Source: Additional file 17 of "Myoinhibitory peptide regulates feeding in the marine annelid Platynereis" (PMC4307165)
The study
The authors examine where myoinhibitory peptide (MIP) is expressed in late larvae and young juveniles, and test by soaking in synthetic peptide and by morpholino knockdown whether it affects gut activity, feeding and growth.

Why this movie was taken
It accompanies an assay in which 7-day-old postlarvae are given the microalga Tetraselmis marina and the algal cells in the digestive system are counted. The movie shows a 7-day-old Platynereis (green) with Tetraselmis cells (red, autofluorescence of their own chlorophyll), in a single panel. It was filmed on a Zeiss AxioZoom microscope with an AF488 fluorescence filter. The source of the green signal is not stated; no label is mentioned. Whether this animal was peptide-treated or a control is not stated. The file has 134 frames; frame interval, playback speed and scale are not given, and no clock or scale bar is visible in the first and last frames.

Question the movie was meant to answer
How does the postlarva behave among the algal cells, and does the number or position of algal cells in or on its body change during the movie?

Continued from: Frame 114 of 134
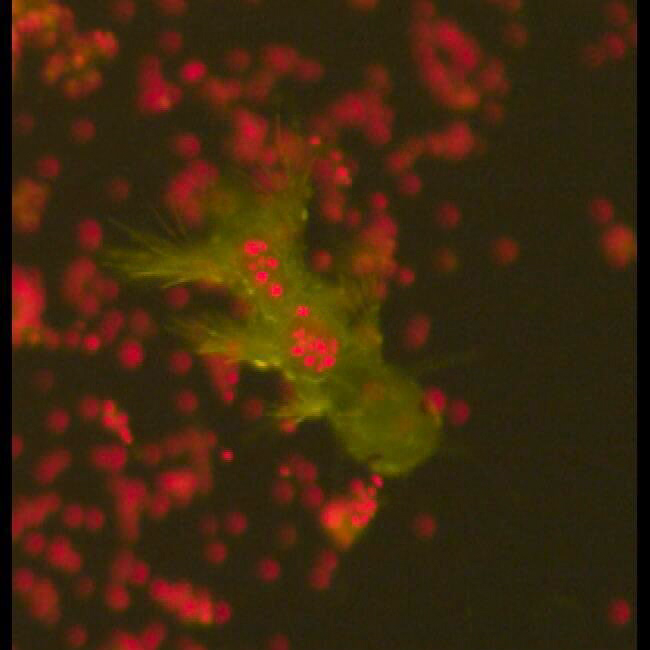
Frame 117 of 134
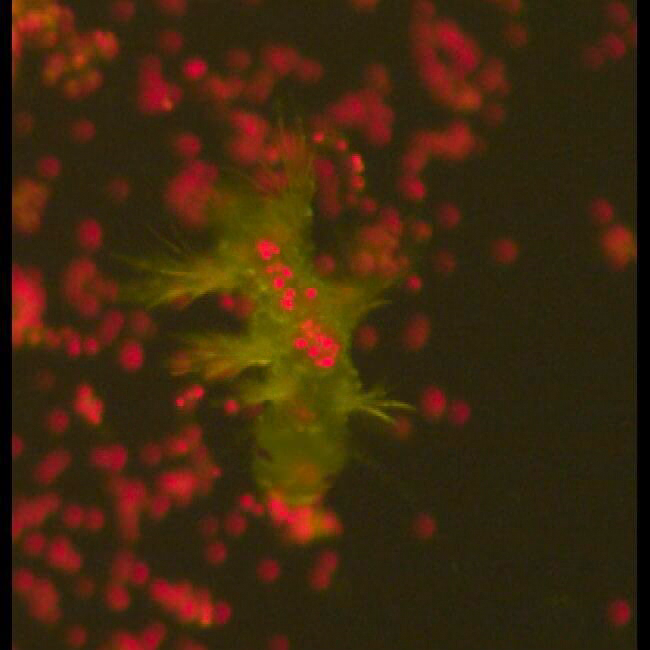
The postlarva swings its head back across and brings it against the algal clump, probably by relaxing the shortened flank and contracting the longitudinal muscles opposite. The turn is fastest between frames 115 and 116, while the tail end stays nearly in place. On the formerly inner flank, the folded mid-trunk and front chaetae spread outward, a likely recovery stroke. The clump shifts with the head, and small cells on that side move away step by step, as expected from pushed water or ciliary flow.

In the midgut, the single cell moves from the front group to beside the rear row, whose leading cell now appears as two. Straightening or gut-wall movement could do this; about 15 to 16 cells remain.

A small, fairly compact spot behind the eyes travels with the head from frame 115 to 116, unlike the external algae left behind earlier, so food in the pharynx is possible again. By frame 117 it cannot be told from free algae that the head now covers: the blurs at the neck and near the front of the head both lie where free cells sat before the head arrived. None of this proves swallowing.

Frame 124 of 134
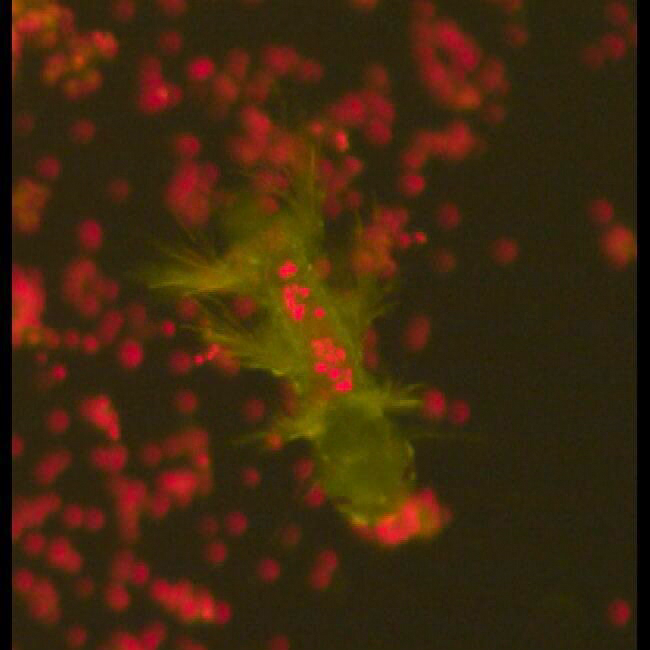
The postlarva keeps the algal clump at the front of its head while it steers. After a small swing one way at frame 118, it straightens and then bends to the other flank, fastest between frames 122 and 123, probably by shortening that flank's longitudinal muscles. The clump follows both ways, so pushing alone does not explain it; mucus, mouthparts or ciliary flow may hold it. The trunk creeps headward as mid-trunk chaetae on the inner flank spread by frame 121 and then fold back, a likely power stroke.

In the midgut, the front algae string out tailward by frame 121, nearly bridging the gap, then repack by frame 124 with a single cell between groups. Straightening and rebending could drive this, with help from gut muscle. About 15 to 16 cells remain.

The blurs over the neck at frames 118–122 stay almost in place, where free algae lay before the worm arrived, and the head swings away from them, so they are external. They do not decide whether the compact spot that rode with the head at frames 115–116 was food, and it is not seen again. No swallowing from the clump is visible.

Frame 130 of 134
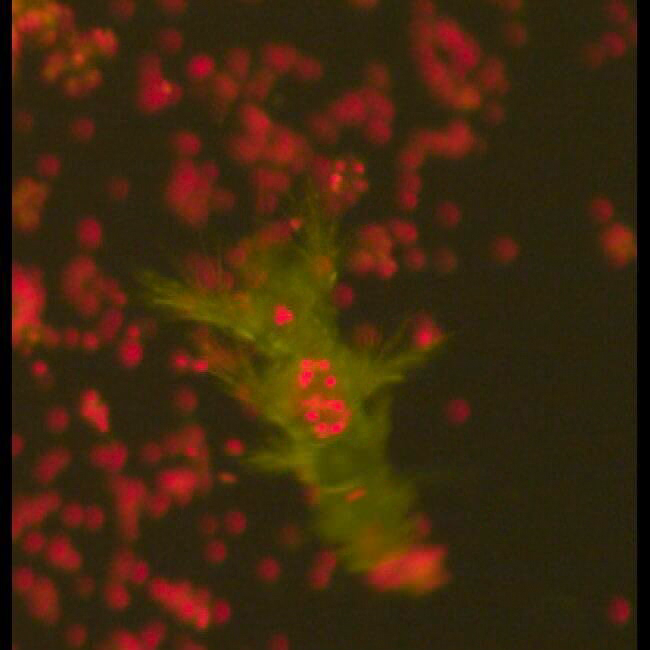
The postlarva may now be swallowing an alga from the clump at its head. A small sharp cell appears near eye level on the head midline at frame 127, when the clump itself comes into focus. It then rides with the head through a fast lunge and a swing back, so unlike the earlier external blurs it is not left behind. By frame 129 it lies further behind the eyes, closer to the midgut, as expected in the mouth or pharynx. Attachment to the head or a focus change remains possible, and it has not reached the midgut.

The front chaetae fold tailward by frame 128, a likely power stroke, and the tail follows by frame 130. The clump stays at the head, further supporting its being held.

In the midgut, the two groups join into a rounded cluster by frame 128 while about two cells separate tailward, perhaps toward the hindgut. Lengthening and gut muscle could both contribute. About 15 cells remain, with no proven gain or loss.

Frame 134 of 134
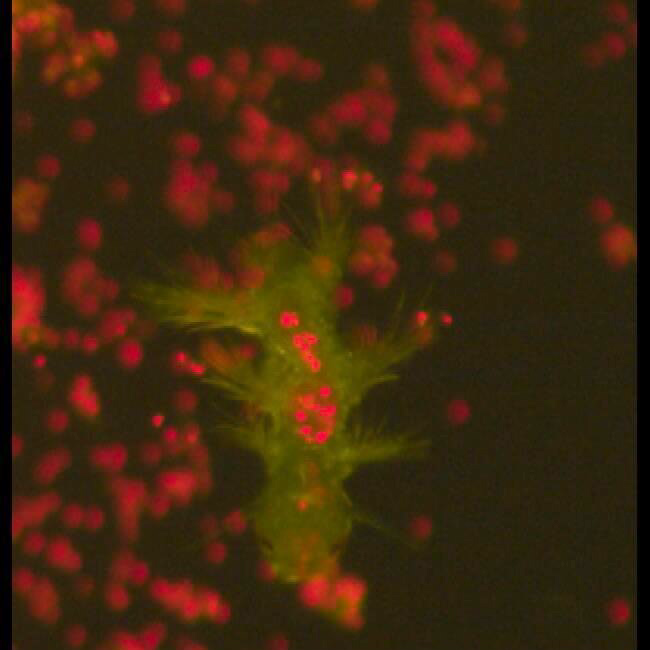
The midgut moves part of its contents tailward. Four or five algal cells string out from the rear of the rounded cluster by frame 132, then close into a narrow row behind a clear gap by frame 134, nearing the rearmost pair. The trunk straightens mainly by frame 131 and then hardly shifts, so gut muscle or cilia probably finish this sorting, perhaps toward the hindgut. About 15 cells remain; none leaves the tail.

The postlarva swings its head back fast, overshoots slightly and recentres, probably by alternating longitudinal-muscle contraction, and the clump follows. The small sharp cell again rides with the head and ends slightly further behind the eyes, strengthening the swallowing reading, but it has not reached the midgut. A blur between the eyes also follows the head, perhaps food at the mouth or held clump algae. Blurs behind it stay fixed and are probably external.

The movie thus shows repeated mixing and probable feeding, but the rise from about a dozen cells is not proven intake.

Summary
The *Platynereis* postlarva steers by bending its trunk, probably through alternating longitudinal muscles, and crawls with parapodial strokes, perhaps aided by cilia. It swept its head from side to side (frames 1–26, 59–64), advanced in steps (27–37, 43–59), held its head in the algae (64–91), turned away (90–100) and crawled to a clump that then followed its head (about 117–134).

Algal cells, some probably swallowed before filming, travelled with the trunk while blurred external algae stayed behind. Within the midgut they repeatedly packed, strung out and split, notably at frames 83–90, 103–107 and 130–134. Some rearrangement followed body bending, but some occurred while the rear trunk was nearly still, so gut muscle or cilia probably contribute. Small sharp algal signals also appeared on the head midline in the pharynx: a string that moved tailward at frames 35–37, and a streak that appeared at eye level at 71, slid tailward, shifted back and forth to 82 and gave way to single spots reaching the midgut edge at 83–87. A compact spot rode with the head at 115–116, and another moved behind the eyes from 127. The first two are the best evidence of swallowing; no cell was followed all the way into the midgut.

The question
The movie answers this partly. It clearly shows the postlarva sweeping its head, crawling and contacting algae, and shows algal cells changing position within its body: compare the single band at frame 51, the packed group with a forward pair at 90, two groups with a cell between at 114, and the front cluster, narrow row and rearmost pair at 134.

Number probably rises a little. Distinguishable midgut cells go from about a dozen early on to about 14–16 from frame 90, after the two pharynx passages, as swallowing would predict. Separating overlaps or focus could explain part of this. No complete swallowing or loss from the tail is visible. One animal of unknown treatment says nothing about MIP's effect.

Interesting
First, the midgut may sort food by local constriction. A gap opened at frames 103–107, and a rear row separated at 132–134 with little trunk movement. I am moderately confident that the gut contributes. Imaging gut-wall muscle with a calcium reporter in restrained animals, with and without blocking contraction, would separate it from bending and cilia.

Second, the pharynx may collect several algae and hold them before releasing them a few at a time (frames 71–87). A sphincter at the foregut–midgut boundary, marked in another movie of this study, could be the gate, and pharyngeal pumping could explain the back-and-forth shift. I am moderately confident of intake toward the midgut but not of the gating. Imaging sphincter calcium while tracking single algae in three dimensions would test it.

Third, the postlarva may hold algal clumps at its mouth. The clump followed the head both ways at frames 117–124 and again to 134, so pushing alone is unlikely. I am fairly confident of the association, but not of the mechanism. Staining mucus, tracking beads around the mouth and filming from below could distinguish mucus, mouthparts and ciliary flow.

